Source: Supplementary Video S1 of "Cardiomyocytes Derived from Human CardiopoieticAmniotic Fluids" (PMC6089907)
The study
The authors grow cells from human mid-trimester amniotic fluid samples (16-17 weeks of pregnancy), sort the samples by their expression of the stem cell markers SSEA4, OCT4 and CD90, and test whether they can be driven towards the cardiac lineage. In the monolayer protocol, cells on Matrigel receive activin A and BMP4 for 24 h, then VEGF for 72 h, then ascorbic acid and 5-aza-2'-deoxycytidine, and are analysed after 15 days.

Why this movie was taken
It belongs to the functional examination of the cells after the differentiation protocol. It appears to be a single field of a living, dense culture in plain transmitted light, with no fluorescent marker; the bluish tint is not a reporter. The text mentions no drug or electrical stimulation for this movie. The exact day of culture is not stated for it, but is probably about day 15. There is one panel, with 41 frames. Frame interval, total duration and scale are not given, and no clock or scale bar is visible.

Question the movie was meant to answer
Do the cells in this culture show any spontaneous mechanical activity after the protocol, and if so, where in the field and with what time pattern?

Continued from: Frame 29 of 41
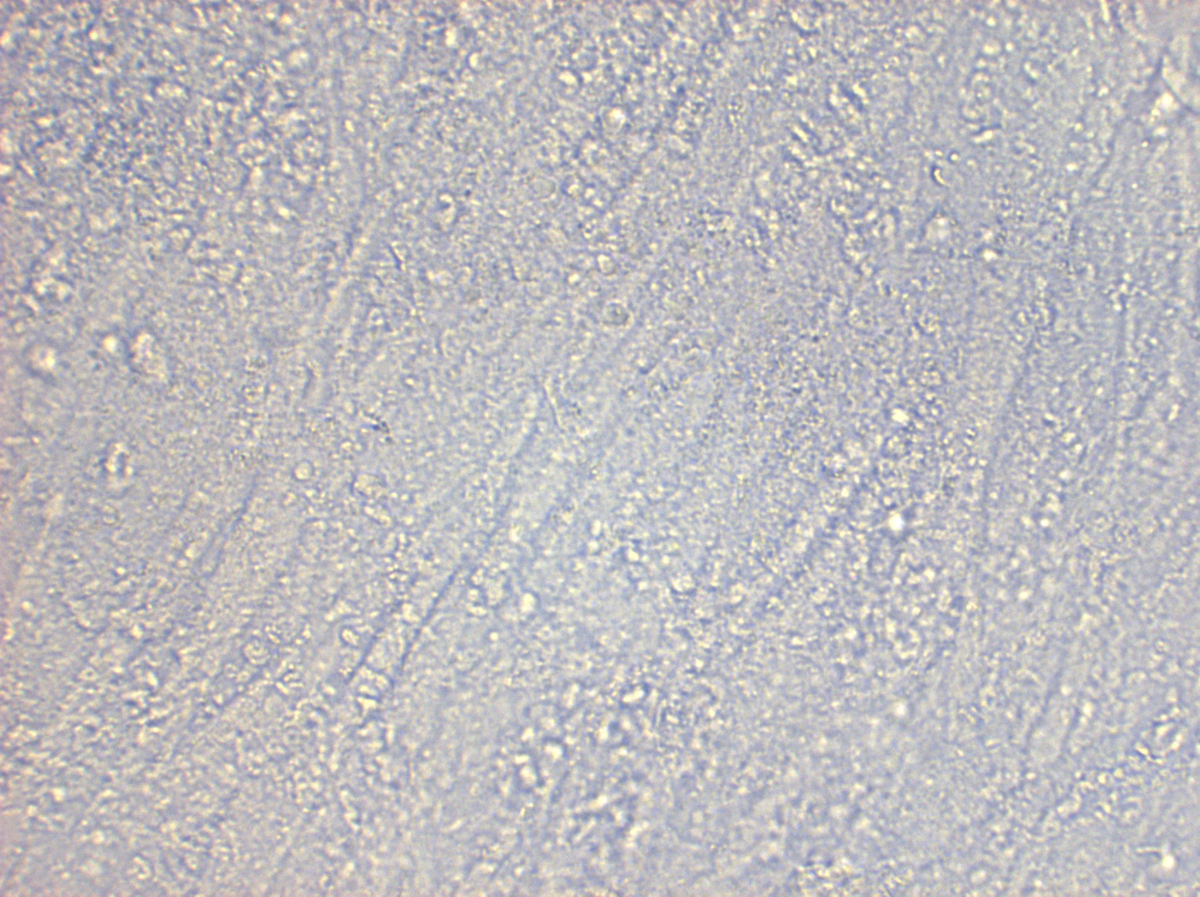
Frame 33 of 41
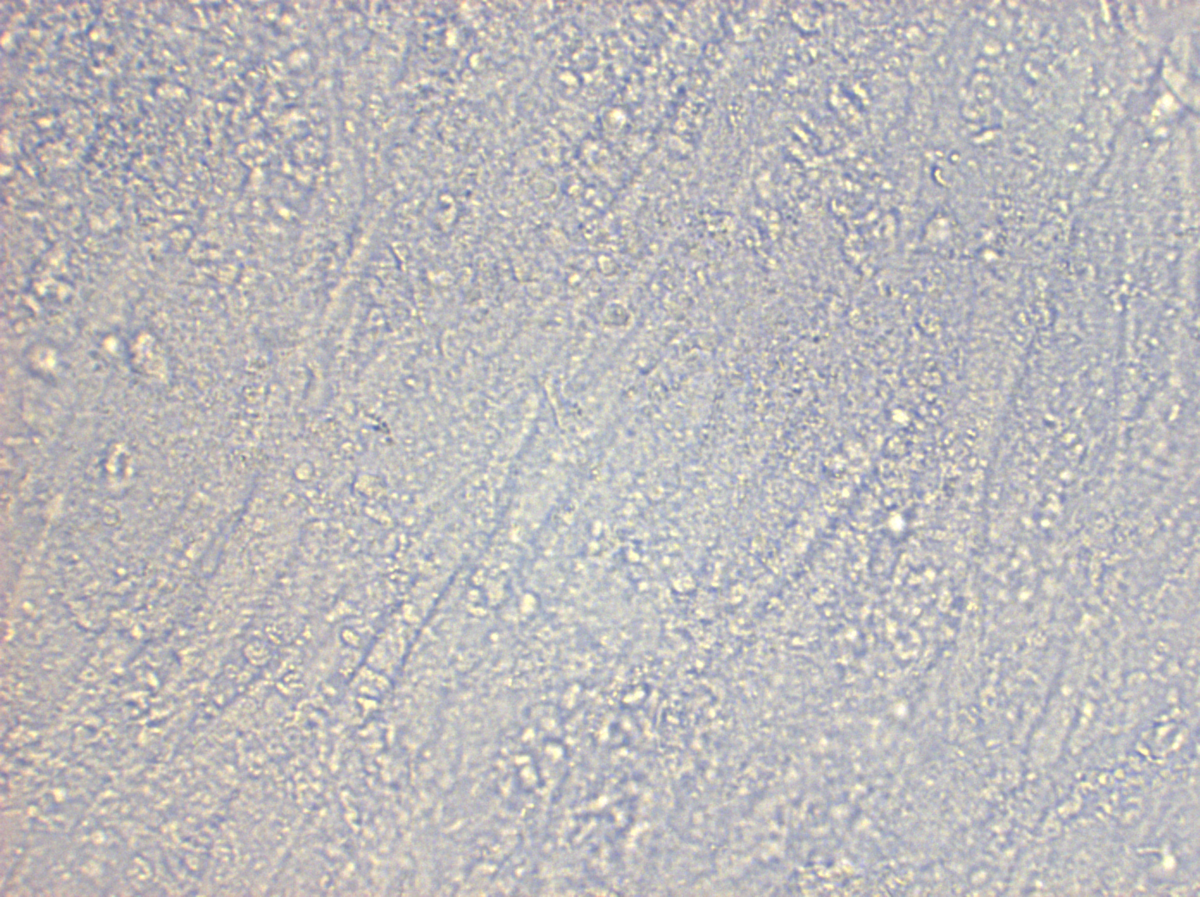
The sheet makes a fifth brief excursion, at frame 31, and is back at rest by frame 32, staying there through frame 33. It is the smallest so far, about half the size of most and a quarter of the third. In frame 31 the granules in the cells right of centre and in the cluster below them look coarser and more blurred, and texture changes across the field in the same places as before. The large vesicles shift only minimally, keep their spacing and regain their earlier appearance one frame later.

The intervals are now six, six, seven and eight frames, so the event came slightly later than I expected: recurrent, but only roughly regular. Slowing in a pacemaker-like cell, for example through slower diastolic depolarisation, could lengthen the pause, but four intervals sampled this coarsely do not establish a trend. The smaller size may mean a weaker twitch or a frame taken off the peak. Repeated quick recovery still fits calcium-driven twitches transmitted elastically through the connected layer. No cell shows a local inward pull, so the source is unlocated and recurrent vibration or refocusing remains possible.

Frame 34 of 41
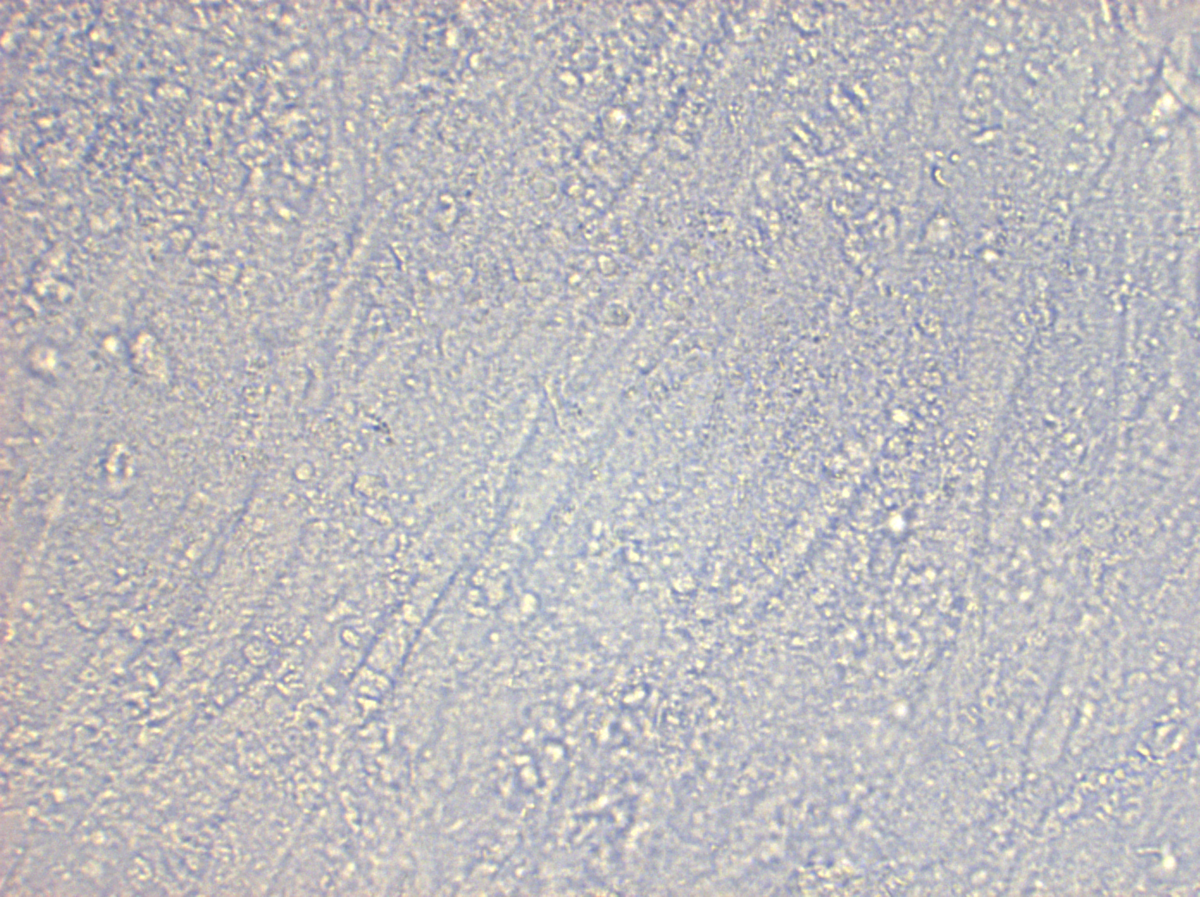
The sheet stays at rest three frames after its fifth excursion, with no cell visibly shortening or lifting. The two bright vesicles in the granular cells right of centre, the cluster below them and the central filament-like structure keep their spacing and sharpness, and only the finest granules between them flicker, without a shared direction.

The layer has therefore kept its resting height since frame 32, with no after-twitch and no residual creep. If pacemaker-like cells are responsible, they are probably in the quiet phase, with calcium back in the stores and sarcomeres relaxed, though transmitted light shows neither. The pause would look the same between pulses of vibration or refocusing. Given past intervals of six to eight frames, the next event would fall around frames 37 to 39, still within the recording, so its timing can test whether the rhythm holds or the intervals keep lengthening.

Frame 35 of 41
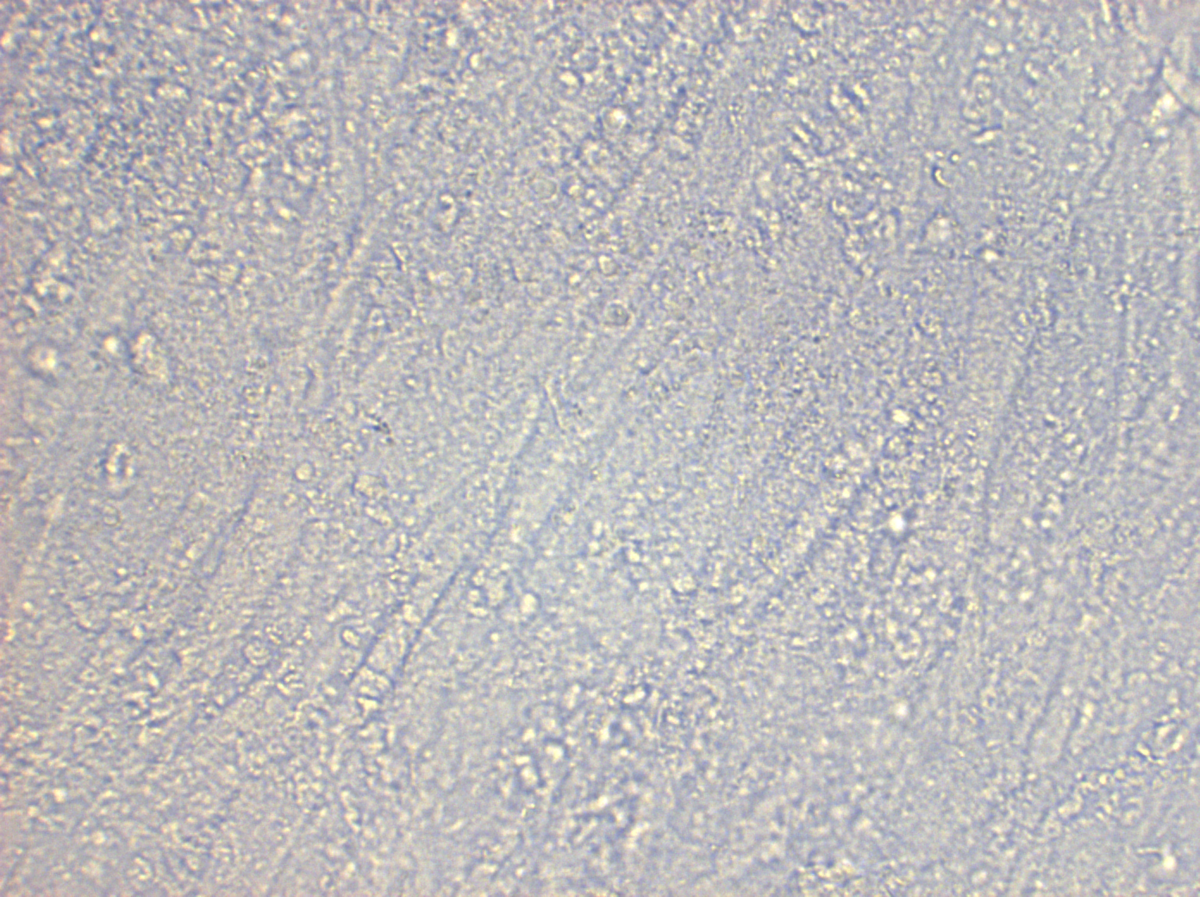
The sheet stays at mechanical rest four frames after its fifth excursion, and no cell visibly shortens, lifts or recoils. The two bright vesicles in the granular cells right of centre keep their distance from each other, from the vesicle below them and from the neighbouring oblique cell border. The darker vesicle near the middle keeps its rim and the one left of centre stays hollow, while only the finest granules flicker, without a shared direction.

This quiet is expected, because no earlier pair of excursions came closer than six frames, so it adds no evidence about rhythm. It does show no early or paired twitch, such as an extra beat from a second pacemaker-like site might produce, although one falling between frames would be missed. Resting cardiomyocyte-like cells and a pause in an outside disturbance still look the same here, and frames 37 to 39 remain the useful test.

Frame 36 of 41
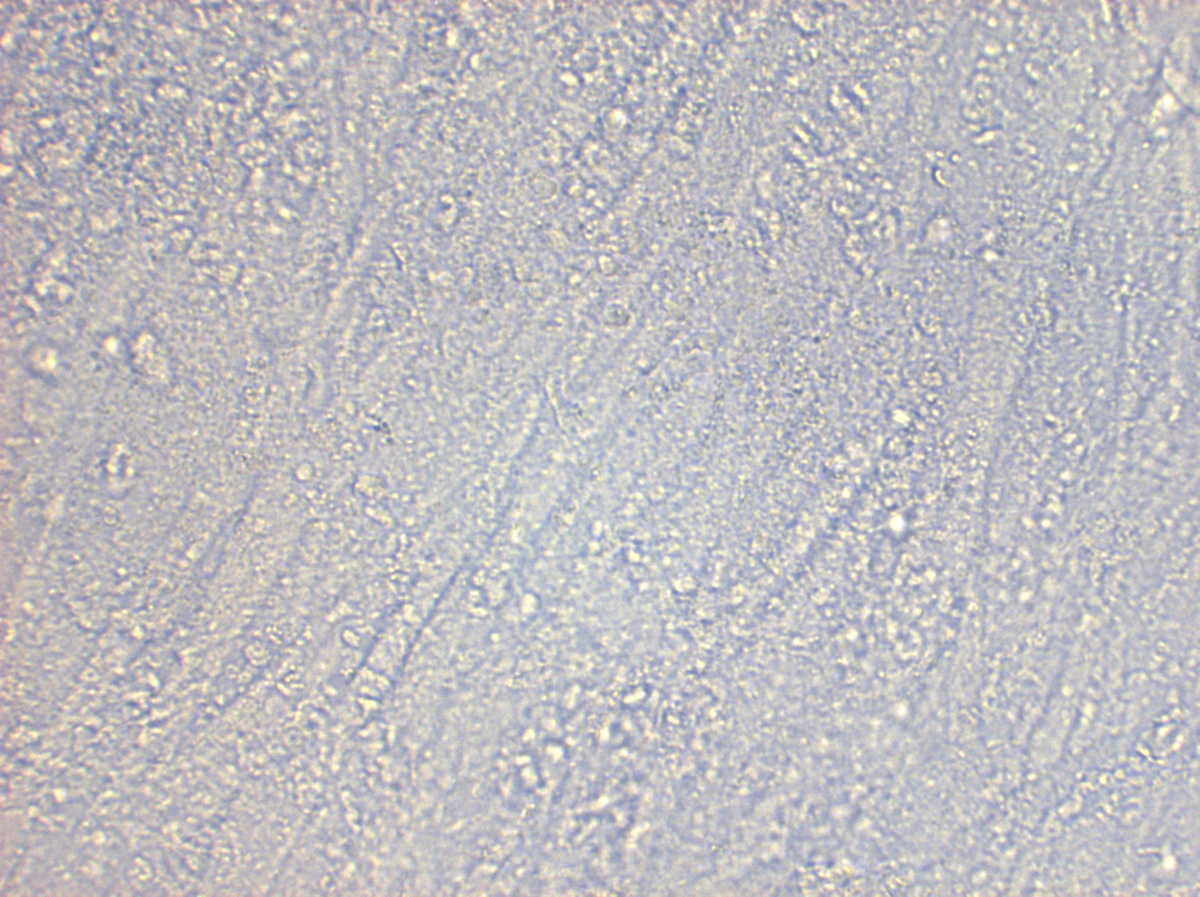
The sheet stays at mechanical rest five frames after its fifth excursion, and no cell visibly shortens or lifts. The two bright vesicles in the granular cells right of centre, the vesicle below them and the cluster toward the lower middle keep their spacing and sharpness. The central filament-like structure does not tilt, and the vesicle near the middle keeps its dark rim. Only the finest granules differ, without a shared direction.

The layer therefore shows no gradual tightening as the expected window approaches; the only early start seen so far was the faint change one frame before the fourth event. If pacemaker-like cells are present, this would suit a slow electrical approach to threshold that produces no force until calcium is released, but an outside disturbance would give no warning either. The quiet is still shorter than any earlier interval, so it does not count against a rhythm; the test starts with the next frame.

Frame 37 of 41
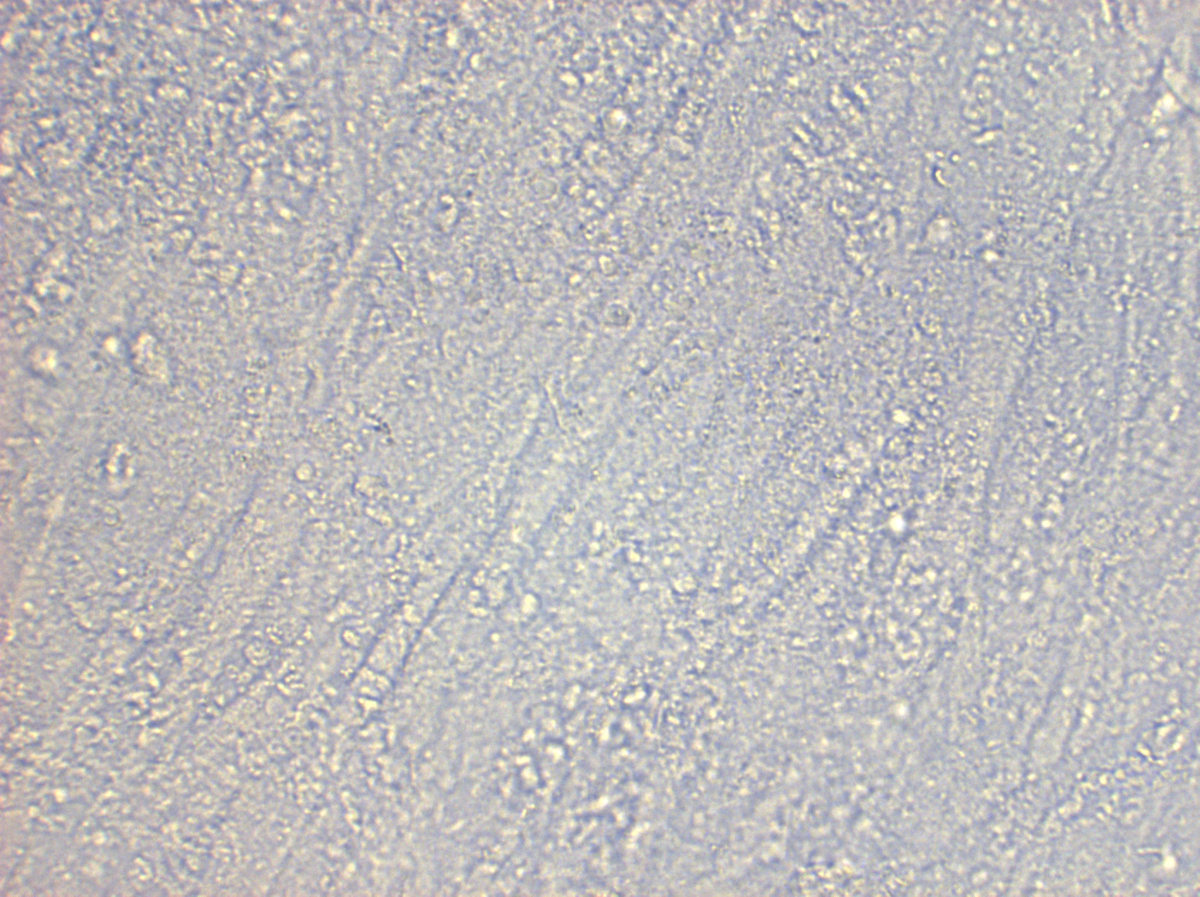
The sheet stays at mechanical rest six frames after its fifth excursion, with no cell visibly shortening or lifting. The two bright vesicles in the granular cells right of centre keep their distances from each other, from the vesicle below them and from the lower cluster. The vesicle near the middle keeps its dark rim and the one left of centre stays hollow, so the layer has probably not changed height; only the finest granules flicker, without a shared direction.

The shortest earlier interval, six frames, has now passed without an event, as it also had by frame 29 before the fifth excursion. That rules out a return to the first spacing but leaves seven or eight frames open, at frames 38 and 39. If the pauses are truly lengthening, as they might in a slowing pacemaker-like cell, the next event would come at about frame 40. An irregular outside disturbance could give the same timing.

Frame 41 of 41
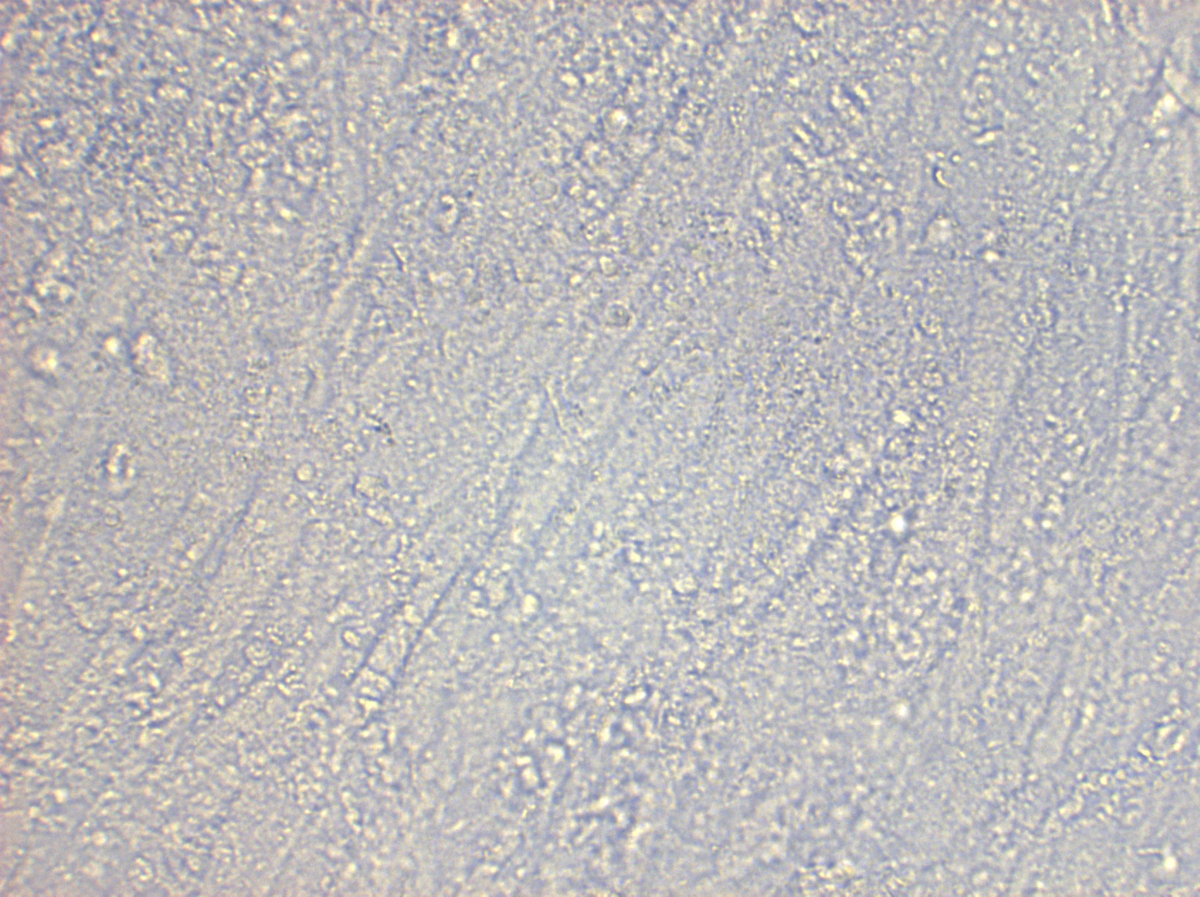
The sheet makes a sixth brief excursion, at frame 38, and is back at rest by frame 39, where it stays to the end. At frame 38 the vesicle near the middle loses its dark rim, the central filament-like structure thickens and brightens, and granules in the cells right of centre coarsen; all revert one frame later, while the large vesicles keep their spacing.

The intervals are now six, six, seven, eight and seven frames, so the pauses are not steadily lengthening, and the slowing pacemaker I raised is not supported. Recurrent, roughly regular, very brief events with quick recovery fit spontaneous twitching, with calcium-driven shortening lifting the connected layer and relaxation letting it settle. The movement is mainly a field-wide change in focus, however, with the same parts of the sheet changing most each time, and no cell visibly pulls its contents inward, so contracting cells, if present, remain unlocated. Periodic vibration or refocusing is still possible; calcium imaging or a contraction blocker could decide.

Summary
The culture is a confluent sheet of human amniotic fluid cells after cardiac induction, aligned by crowding and loaded with vesicles that serve as motion markers. In a beating cardiomyocyte, depolarisation admits calcium, the sarcoplasmic reticulum releases more, and sarcomeres shorten; calcium reuptake then lets elastic adhesions restore the sheet. These steps are known from other work and are not visible here.

The layer made six brief excursions, at frames 4, 10, 16, 23, 31 and 38, each reversed by the next frame; the fourth had already begun faintly at frame 22. Vesicles lost their rims or filled in, fine filaments sharpened and granules coarsened, while larger vesicles shifted together, by about 0.07 to 0.3% of the field width, and kept their spacing. Intervals were six, six, seven, eight and seven frames, with stillness between. Sizes differed: the third was nearly twice the usual size and the fifth about half. Recovery was complete except after the third, which left a small uniform sideways offset. A slow drift, equal everywhere, ran through the whole recording, so there was no net shortening. Real durations are unknown because the frame interval is not given.

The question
The movie answers this partly. Something recurrent happens: the layer changes briefly every six to eight frames, roughly regularly. This fits spontaneous twitching lifting a connected layer. Location is not answered: the whole field changes in the same frame, no cell draws its contents inward, and no wave or centre of pull is resolved. Repeated vibration or refocusing could produce similar changes; a repeating video-encoding fault is less likely, because the layer really shifts sideways and by different amounts. The movie therefore suggests rhythmic mechanical activity but does not prove that these cells contract, still less that they are cardiomyocytes. Caution is warranted because, in another laboratory, amniotic fluid stem cells given a Wnt-based cardiac protocol expressed troponin T yet did not contract spontaneously (PMC6349909). No beat rate can be given.

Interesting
First, distant cells change together, mainly in apparent height, and the same parts of the sheet change most in every event. The shared shift runs roughly along the cells' long axes, as force passed along aligned cells might, but one field cannot exclude coincidence. The visible layer may be carried passively by contracting cells beneath it or outside the field, or the whole dish may move; the uniform offset after the third event leans slightly toward the dish. I am confident of the pattern, not the cause. Faster, wider imaging with calcium dye, a fixed bead on the dish and blebbistatin would separate these.

Second, intervals vary from six to eight frames without a steady lengthening, and event size varies about fourfold. This could reflect an immature pacemaker and uneven force, but if each event lasts no longer than about a frame, catching it on or off its peak would create much of the difference in size; confidence is low. Longer, timed recordings with voltage dye, and ivabradine to slow HCN-dependent pacing, would test it.

Third, many cells are packed with refractile vesicles. These may be lipid droplets, or vacuoles reflecting stress from dense culture or 5-aza-2'-deoxycytidine. Their abundance is clear, their identity is not. Lipid and lysosome dyes, viability staining and untreated controls, combined with α-actinin and troponin staining, would show what they are and whether vesicle-rich cells are cardiac.

